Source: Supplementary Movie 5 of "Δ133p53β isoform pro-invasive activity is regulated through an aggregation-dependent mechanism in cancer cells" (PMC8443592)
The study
Δ133p53β is a shortened form of p53 that lacks the N-terminal part of the protein. The authors express it in cultured human cancer cells, alone or with possible partner proteins such as p63 isoforms, and study its state in the cell and how the cells behave.

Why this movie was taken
It is one of a set of six (Movies 4-9) of MCF-7 human breast cancer cells, which are mock transfected or express Δ133p53β, a ΔNp63 isoform, or both. Here the cells were transfected with wild-type Δ133p53β tagged with EGFP, without added p63. Single panel: DIC (grey) shows all cells; green is taken to be the EGFP tag, marking cells that express the fusion protein. Filmed from 4 to 20 h after transfection; the methods give one image every 10 min. The 100 frames fit this. No clock or scale bar is visible in the first and last frames.

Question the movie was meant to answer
How do the shape, cell-cell contacts and movement of MCF-7 cells behave over time when this isoform is expressed?

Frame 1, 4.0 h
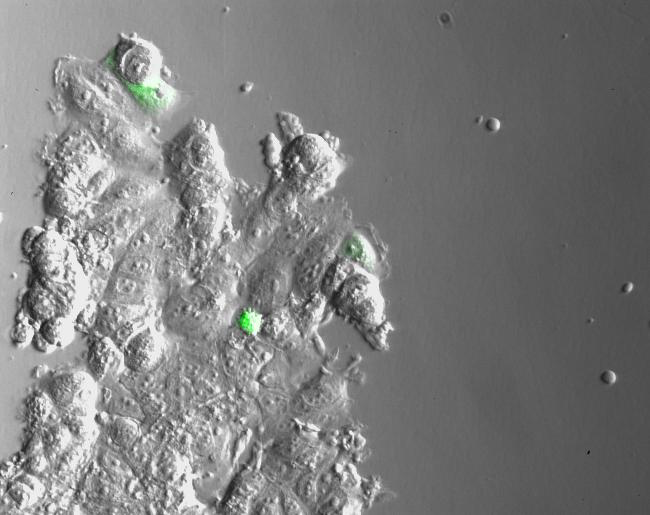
MCF-7 cells are luminal breast carcinoma cells that keep much of their epithelial character: in other work they hold together through E-cadherin junctions, grow as cohesive islands and migrate little. They carry wild-type p53, which normally works as a tetramer that activates genes through its N-terminal domains. Δ133p53β lacks those domains and the start of the DNA-binding core, and its β tail replaces part of the tetramerization region, so it probably acts through partners or altered folding rather than as an ordinary p53. Elsewhere, Δ133 isoforms have been linked to invasion, so the test is whether expressing cells loosen contacts, change shape or move.

At 4 h the cells form one cohesive island beside open substrate. Its interior cells are flat and closely apposed, with nuclei and nucleoli visible in DIC, while rounded cells pile up along the margins, perhaps poorly spread, dividing or stressed by transfection. EGFP-tagged protein is detectable in only about three places: a spread cell at the island's tip, partly beneath a rounded neighbour; a dimmer cell at the free edge; and a small, intensely labelled, knobbly sphere in the interior, probably a shrunken, dying cell. Expression is thus just beginning or inefficient, leaving mostly unlabelled cells as neighbours for comparison.

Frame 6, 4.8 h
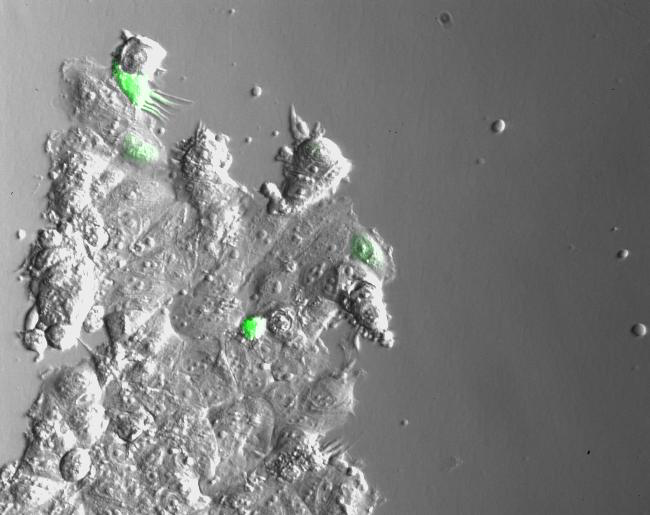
The transfected cells are accumulating Δ133p53β-EGFP, and the brightest one has pulled back its free edge. The tip cell's broad skirt stays spread until about 4.3 h, then withdraws toward the island within one or two frames, leaving straight, labelled fibres fanned over the substrate. These are probably retraction fibres: actomyosin draws the cell body in while old adhesions hold the membrane threads. The cell still touches its neighbours, so this is loss of spreading rather than escape.

A flat neighbour just behind it, unlabelled at 4.0 h, becomes faintly positive by about 4.3 h and brightens steadily. Its signal and the edge cell's fill ovals that look nuclear, whereas in the tip cell the protein reaches into the fibres, so at least some is outside the nucleus.

Unlabelled marginal cells also turn spiky, and rounded interior cells become more angular, so remodelling is not specific to expression; recovery from transfection could contribute. The small bright sphere stays compact, still consistent with a dying cell.

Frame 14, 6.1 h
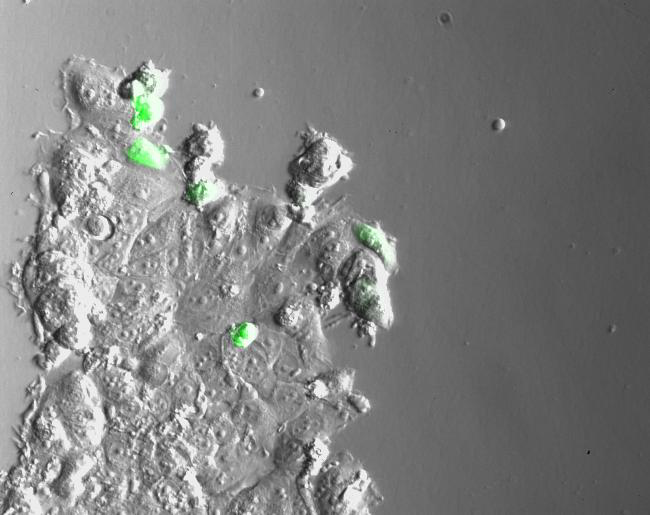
More cells are switching on Δ133p53β-EGFP, and the brightest continues to contract. The tip cell's retraction fibres thin from several to one or two by about 5.5 h, shrink to a stub by 5.9 h and are gone by 6.1 h, probably as their last adhesions release. Its body is now a compact mass drawn back toward the island with its rounded neighbour. Signal now reaches into that neighbour, through either overlap or new expression.

The flat cell behind it brightens strongly, and its signal becomes angular and pointed rather than oval, suggesting that the protein also fills cytoplasm. A marginal cell turns faintly positive by 5.3 h, then gathers into a small, spiky body by 6.1 h. The edge cell's signal lengthens along the island rim, and a faint positive appears in the clump beside it.

Meanwhile, heaped unlabelled interior cells flatten into the sheet. One deep in the island, a smooth sphere since about 4.6 h, becomes two touching bodies at 5.9 h and flattens by 6.1 h, almost certainly a division, so rounding here can be normal and reversible. Labelled marginal cells compact, which fits an expression effect, but unlabelled marginal cells also remain rounded, so position or transfection stress could explain it. No labelled cell has left the island.

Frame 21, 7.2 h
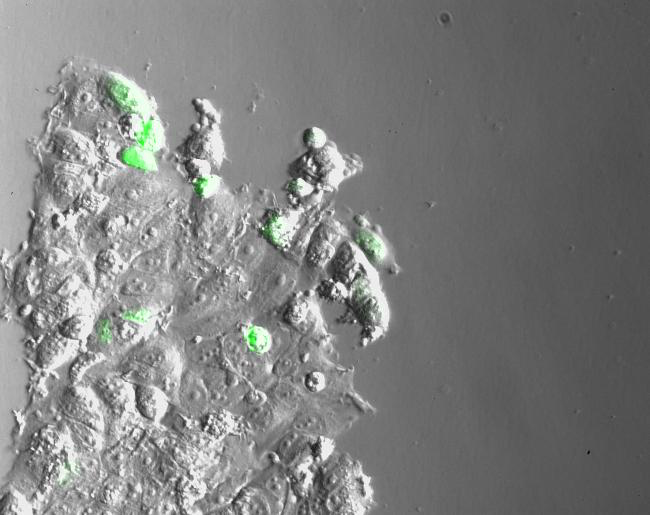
Δ133p53β-EGFP expression is spreading through the island, and its cells respond in opposite ways. The tip cell's formerly rounded neighbour brightens and spreads into a smooth, elongated cell along the rim, so its signal at 6.1 h was probably new expression rather than overlap. The tip cell stays compact but closes its gap with the flat positive cell behind it, leaving a touching chain of three. Expression therefore does not simply force rounding or break contacts.

By contrast, a flat cell beneath the outer clump pulls in at about 6.6 h, just as a faint labelled crescent appears, and is knobbly by 7.2 h. Thickening could itself raise visible signal, so the order of cause is unclear. Both outlying clumps extrude smooth spheres from about 6.7 h, one weakly labelled and the others unlabelled, probably blebs of stressed or dying cells.

Two faint interior patches strengthen from 6.4 h and another appears deeper by 7.2 h, while surrounding unlabelled cells continue flattening. No positive cell has migrated away.

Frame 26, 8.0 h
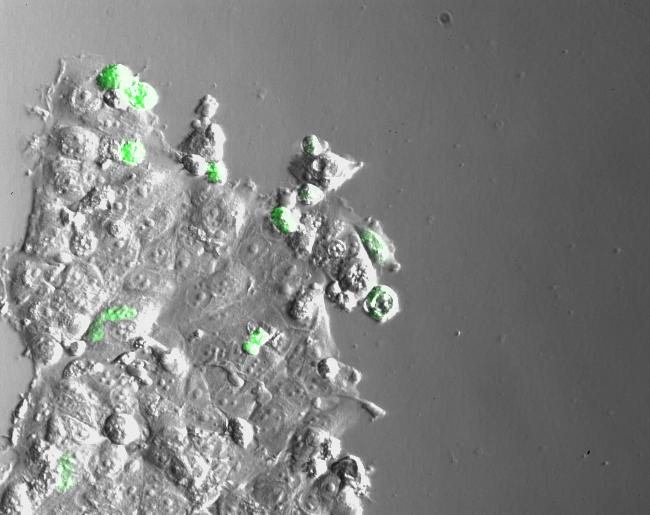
The brighter Δ133p53β-EGFP cells now round up and lose some contacts, so the spreading noted at 7.2 h was transient. The chain of three breaks by 7.6 h: the elongated rim cell and the compact cell beside it stay together as a rounded pair at the tip, while the third pulls into a separate ball behind them. Contractility has probably overcome substrate adhesion and one cell-cell contact, though early death could look similar.

On the outer rim, a thick, faintly positive mass contracts from about 7.6 h and becomes a labelled sphere with a large internal compartment, possibly a vacuole, protruding from the island by 8.0 h. The intensely bright interior sphere opens at 7.4 h and splits into lobes, strengthening the case for a dying cell breaking up.

The dimmer interior positives brighten, and two nearly join as a bent strip, yet stay within the flat sheet. The spread edge cell also persists. Rounding of labelled cells may therefore depend on expression level or exposed position. An unlabelled interior cell rounds differently: it is a smooth sphere with a central band at 7.4 h, two separate bodies at 7.6 h and flat by 7.7 h, a division that leaves the sheet closed. No positive cell has crawled away.

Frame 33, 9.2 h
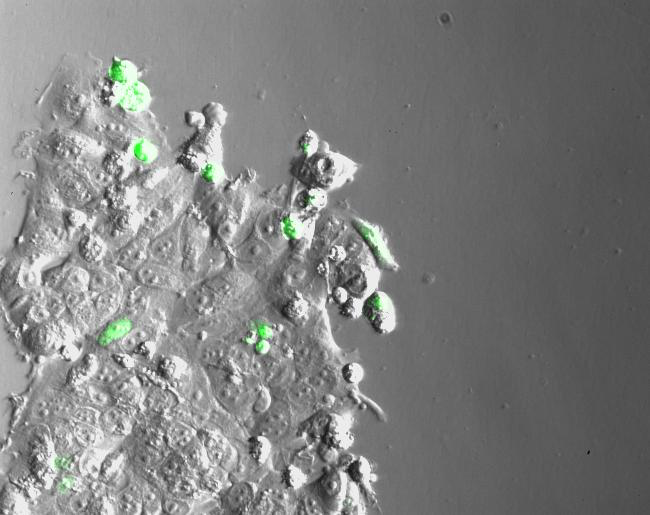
The Δ133p53β-EGFP cells continue to reshape without dispersing. The tip pair stays rounded and in contact, pivoting from side by side to stacked. The ball behind them shifts to the island rim by about 8.8 h and tightens, probably as contractile cortex keeps winning over adhesion. Beside the pair, unlabelled cells hold a thin, spread lamella, and interior cells flatten until their borders and nuclei stand out, so the sheet itself remains healthy.

Deeper in, the bent strip shortens into one compact patch by 8.5 h, then lengthens again into an oval; it was probably one cell, not two joining. The edge cell narrows into a tapered spindle along the rim, suggesting polarization, but does not crawl off. The vacuolated sphere loses its ring-like pattern, its signal collecting at one pole, through either internal rearrangement or overlap with an unlabelled cell.

The bright interior remnant separates into several beads, as expected of apoptotic fragmentation, while neighbouring cells stay intact.

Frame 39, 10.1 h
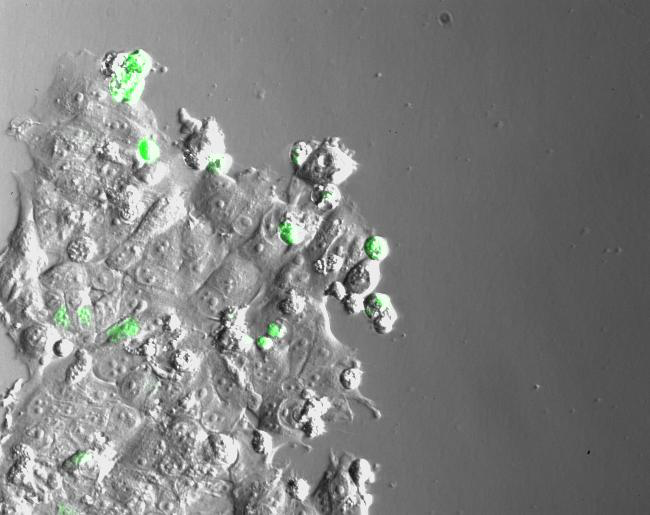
The spindle-shaped Δ133p53β-EGFP cell at the rim now detaches its ends and rounds up, so its narrowing was probably early contraction, not the polarization suggested at 9.2 h. It shortens by 9.3 h, leaves spiky retraction fibres on the substrate, and is a smooth ball by 10.0 h, still attached to the clump. As at the tip, cortical tension has probably beaten adhesion; entry into mitosis or death could look alike.

Unlabelled cells do the same: one near the free edge bunches up with radiating fibres by 9.5 h, and an interior cell beside the apoptotic beads collapses at 9.8–10.0 h. Contraction therefore cannot be credited to the isoform alone.

Around 9.7 h, two adjacent flat interior areas become faintly positive together and brighten. Their mottled ovals look nuclear, perhaps sister cells sharing plasmid or one binucleate cell. They and the neighbouring positive oval stay within the sheet. The tip pair's signal becomes patchier, consistent with blebbing or clumped protein.

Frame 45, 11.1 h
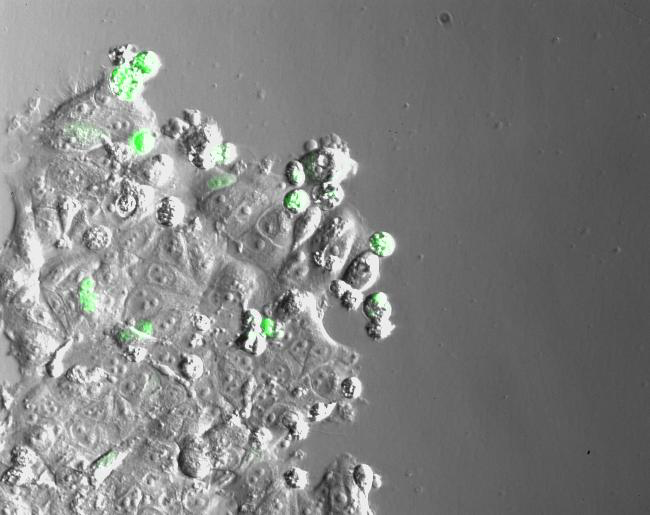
Δ133p53β-EGFP cells still move with the sheet rather than leave it. The two mottled ovals deep inside, which had been drawing together since about 9.8 h, touch by 10.3 h, then turn and shift together a short way toward the tip. Such coordination favours one binucleate cell over sisters, though borders are too faint to be sure. The neighbouring oval splits into two patches from 10.8 h as a thick ridge crosses it, either a folding cell or an unlabelled neighbour overriding it.

Faint expression starts in two flat cells, one near the tip from 10.3–10.5 h and one at the rim by 10.8 h. Between 10.9 and 11.1 h, the lamella beside the tip pair withdraws, leaving bristling retraction fibres, so the spreading seen at 9.2 h has failed.

Lower in the sheet, two unlabelled cells appear to divide: one rounds by 10.1–10.3 h, is two bodies at 10.5 h and flattens by 10.8 h; the next is round at 10.8 h, double at 10.9 h and flat by 11.1 h. Neighbours therefore still cycle and respread.

One rounded positive cell shifts outward to touch the outer clump, with no visible leading edge; it is probably pulled or pushed. The apoptotic beads come to lie against unlabelled rounded cells, but engulfment is not visible.

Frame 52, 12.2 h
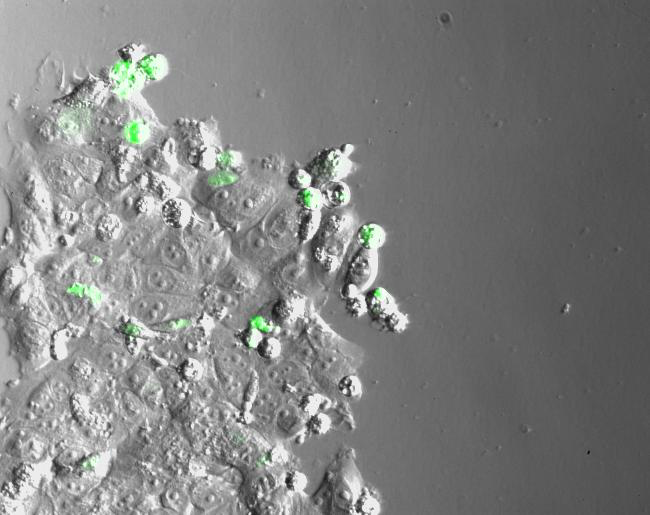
The interior Δ133p53β-EGFP cells now change shape within the sheet. The pair of mottled ovals, which I read as one binucleate cell, becomes angular by 11.4 h, sheds or strands a small labelled piece by 11.8 h, and is a ragged, sideways-drawn patch by 12.2 h. The protein therefore probably fills cell body and processes, which weakens the binucleate reading.

The neighbouring two patches slide apart along the ridge from 11.8 h, ending as tapered bodies apparently joined by a thin strand. One cell stretching between adhesions or two separating could explain this.

At the rim, the flat positive cell brightens but stays spread, so expression at this level does not force rounding. The failed lamella beside the tip pair bunches into a thick mass by 11.8 h. Around the apoptotic beads, label now lies over the unlabelled rounded cells, through overlap or uptake. Lower in the sheet, an unlabelled cell is a smooth sphere at 11.3–11.4 h, two-lobed at 11.6 h and flat by 11.8 h, probably another division, since it respreads rather than blebs. No positive cell has left the island.

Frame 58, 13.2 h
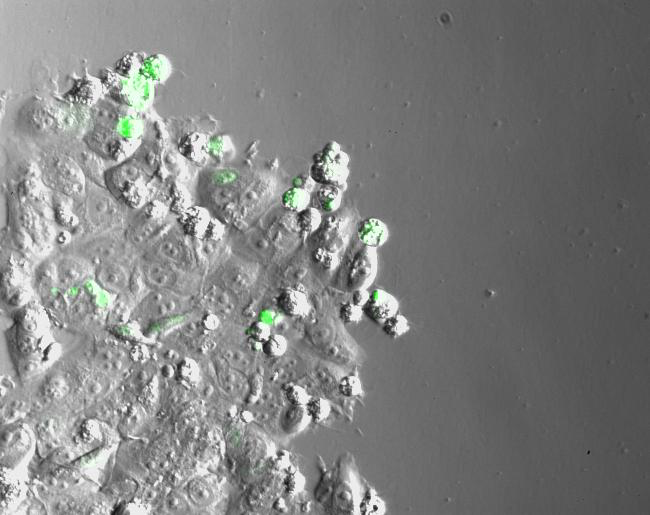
The Δ133p53β-EGFP cells keep diverging: spindles form inside the sheet while exposed cells stay round and bleb. The two tapered bodies lengthen along the ridge from 12.9 h, the longer one dimming as it stretches, probably because it thins. Deeper in, the ragged positive cell breaks into pieces, then becomes a compact body trailing labelled beads by 13.1–13.2 h; a beaded, retracting process or early fragmentation would fit.

The flat rim cell's label is an oval with darker spots resembling nucleoli, so the protein there is probably mainly nuclear. At the tip, the separated ball touches the pair again by 13.1 h, re-forming the chain of three; its separation need not mean permanent loss of adhesion.

The outer clump becomes a cluster of smooth blebs as its label fades, suggesting cell death. Label over the unlabelled cells beside the apoptotic beads recedes, favouring overlap over uptake. No positive cell has left.

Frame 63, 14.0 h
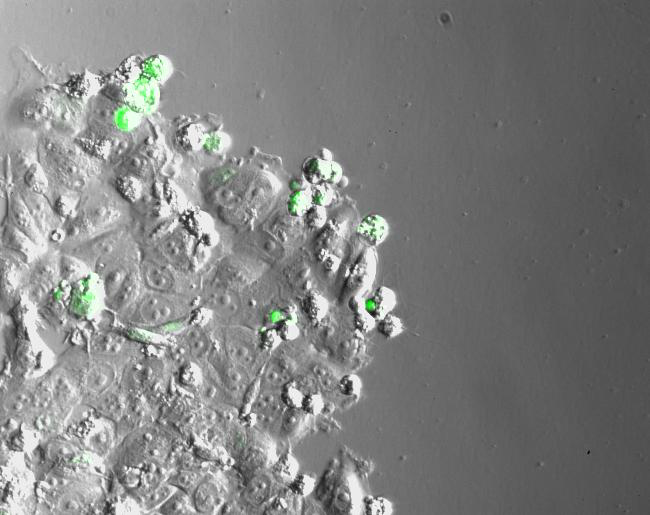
The most mobile Δ133p53β-EGFP cell deep in the sheet pulls itself together rather than fragmenting. Its body and trailing beads draw in from about 13.5 h, and by 14.0 h it is a thick, lumpy mass with thin fibres still anchored to the substrate. The beads at 13.2 h were thus probably part of a retracting process, although blebbing death remains possible. The two tapered bodies beside it come into line as one bowed strip, which suggests tension through stretched, still-attached cells.

The outer clump's blebs swell and rearrange, and its label returns by about 13.5 h, so the fading I noted earlier was not lasting loss of protein. The rim cell's nuclear-looking signal dims and narrows beside a sharply outlined, multinucleate-looking domed cell, perhaps from protein loss or a tilted nucleus.

The chain of three tightens. Unlabelled cells also elongate, one beneath the apoptotic beads into a thin spindle, so stretching is not specific to expression. No positive cell has left.

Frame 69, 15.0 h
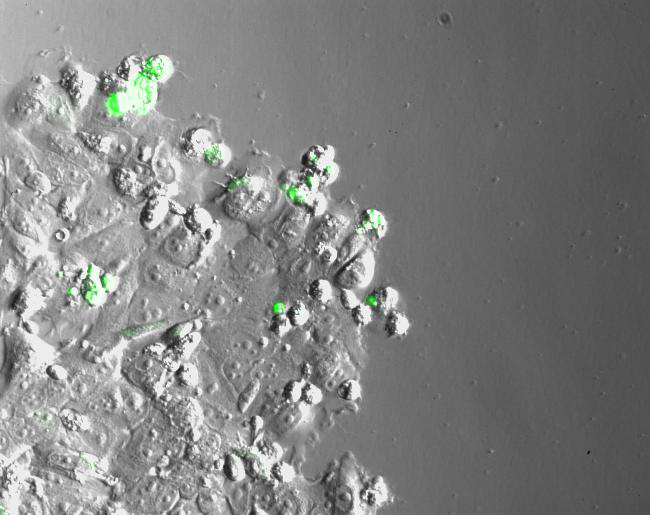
The flat, nuclear-labelled Δ133p53β-EGFP cell at the rim now loses its spread shape, so its earlier resistance to rounding was only temporary. It and the multinucleate-looking domed cell hold until about 14.5 h. From 14.7 h both draw in, leaving spiky retraction fibres on the labelled side and a smaller, granular dome by 15.0 h. The label lies in a narrow, spiky body against the dome, so it is probably a separate cell pressed to it.

Deeper in, the lumpy positive mass turns spiky at about 14.3 h, then splits into bright lobes, which favours blebbing death over the recovery I suggested at 14.0 h. Below it, the sheet thins into a smooth, bare-looking opening by about 14.8 h, beside a thick unlabelled cell that is drawing in. One tapered body nearby straightens into a thin, dim strip, while the other gathers against a heap of unlabelled cells, so they are probably two cells.

The unlabelled spindle below the apoptotic beads loses its upper attachment by 14.2 h and shortens. The chain of three persists; no positive cell crawls away.

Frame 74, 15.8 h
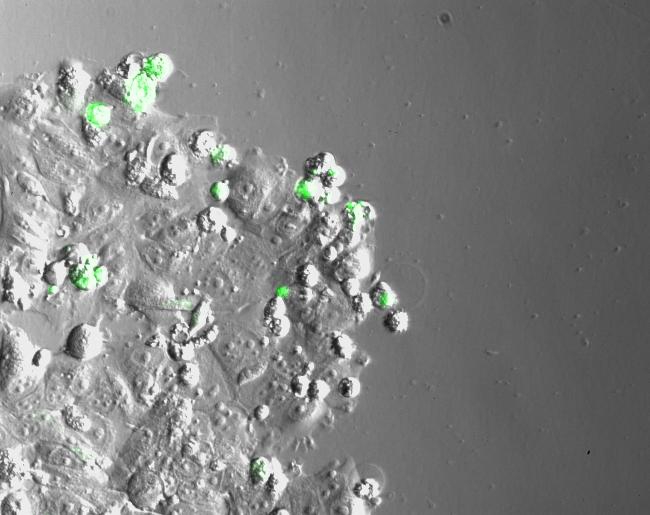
The Δ133p53β-EGFP cells keep rounding up, while unlabelled neighbours round smoothly within the sheet. The spiky positive cell beside the domed cell becomes a smooth ball by 15.2 h, still joined for a while to a small bud, while the dome flattens into an intact cell with a clear nucleus and nucleolus. Near the island's lower rim, a faint positive likewise gathers into a brighter, compact body by 15.5 h; thickening alone could raise its signal.

Deeper in, the smooth opening in the sheet is wide by 15.3 h. The thin dim strip near it shortens from 15.3 h and widens into an oval by 15.6 h. An unlabelled cell bordering the opening then draws in and is a smooth, tethered dome by 15.8 h, and a second one beside the strip begins to thicken. Released tension could explain the strip's shortening, while the smooth domes suggest cells entering mitosis. The chain of three breaks again by 15.8 h.

Two marginal clusters, one containing a positive cell, carry large, nearly transparent bubbles from about 15.3 h, probably ballooning membrane of dying cells. No positive cell crawls away.

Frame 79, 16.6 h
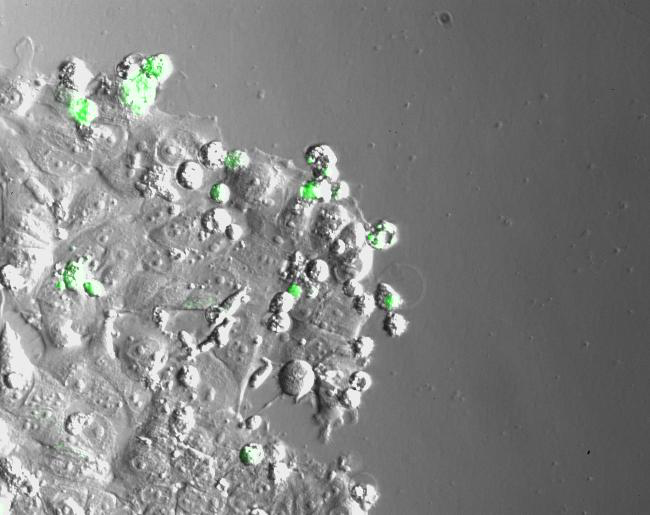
The unlabelled sheet is dividing, whereas exposed Δ133p53β-EGFP cells stay round. The smooth dome at the interior opening becomes two separate bodies at 16.1 h, both spreading by 16.3 h. The cell beside the dim labelled strip is a sphere from 16.0 to 16.3 h, a two-lobed mound at 16.4 h and flat by 16.6 h. Near the free edge, a third flat unlabelled cell thickens at 16.3 h and is a smooth dome by 16.4 h, tethered by retraction fibres, opening the sheet to bare substrate.

Doubling followed by respreading makes mitosis likely for the first two and plausible for the third. Elsewhere, both mitotic cells and detaching interphase cells round up and leave retraction fibres (PMC9106588, PMC10165398), so a smooth dome alone is not proof.

By contrast, a positive rim cell slides outward along the edge, becoming a vacuolated ball by 16.3 h with label confined between its compartments, probably a stressed or dying cell. Although displaced, it stays attached to the island. The lumpy positive mass remains lobed, and an unlabelled cluster beside the remaining bright apoptotic bead abruptly blebs by 16.6 h.

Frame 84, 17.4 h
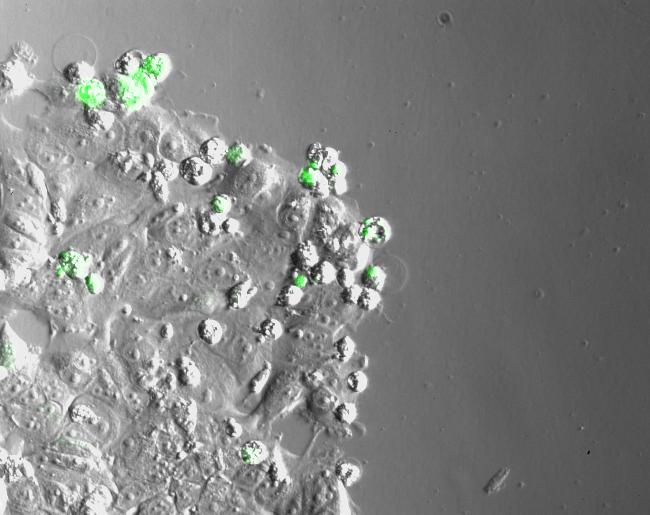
The unlabelled dome at the free edge completes its rounding cycle: it stays smooth to 16.8 h, becomes two-lobed at 16.9 h, and has flattened by 17.1 h, then spreads obliquely over part of the gap it opened. This supports the mitotic reading, though two daughters are not clearly resolved after spreading. Much of the flat sheet can thus still respread.

The rounded Δ133p53β-EGFP cells do not recover. The vacuolated ball keeps its label between compartments, and the bubble-bearing positive cell shifts back against the island, leaving fibres behind, so it is being held or pulled in. The separated tip ball again approaches the pair, and an unlabelled rounded body beside it carries a large, nearly transparent bubble by 17.4 h, probably ballooning membrane. A thick cell deep in the sheet turns faintly positive from 16.8–16.9 h, probably late expression.

The blebbing unlabelled cluster boils through 17.1 h, then settles into granular lumps, as dying cells would. Another unlabelled cell, along the upper rim, extends a thin branched process, then collapses into a bristly mass by 17.4 h. No positive cell migrates away.

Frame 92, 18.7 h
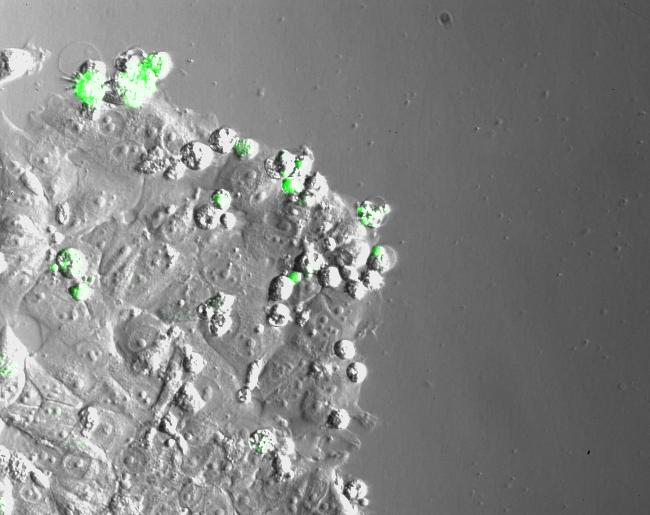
The flat sheet repairs its free edge while the rounded Δ133p53β-EGFP cells keep degenerating. Bare substrate still shows there at 17.9 h, then thin spread cells cover it by 18.2 h; a small, round, bare-looking opening deep in the island stays open. Interior nuclei stay sharp, so neighbouring adhesion and spreading still work.

The lumpy positive mass deep in the sheet has budded a smooth labelled sphere that stands clear of it at 17.7 h, touches it again by 18.1 h, and remains beside it as small beads appear at their junction from 18.4 h. This supports fragmentation, probably apoptotic. The vacuolated rim ball enlarges one clear compartment by 17.9 h, then shrinks into a lumpy, labelled body, as though its swelling had collapsed.

At the tip, the separate ball repeatedly touches the pair and becomes bristly from 18.4 h, perhaps as contraction exposes retraction fibres. A strongly positive body protrudes at the field's lower border from 17.7 to 18.1 h and withdraws; most of that cell is out of view. The outer clump drifts inward, and two unlabelled rounded bodies join into one heap, so loosely attached cells are probably carried by the sheet. A faint flat positive fades, perhaps through thinning or protein loss. No positive cell in view migrates away.

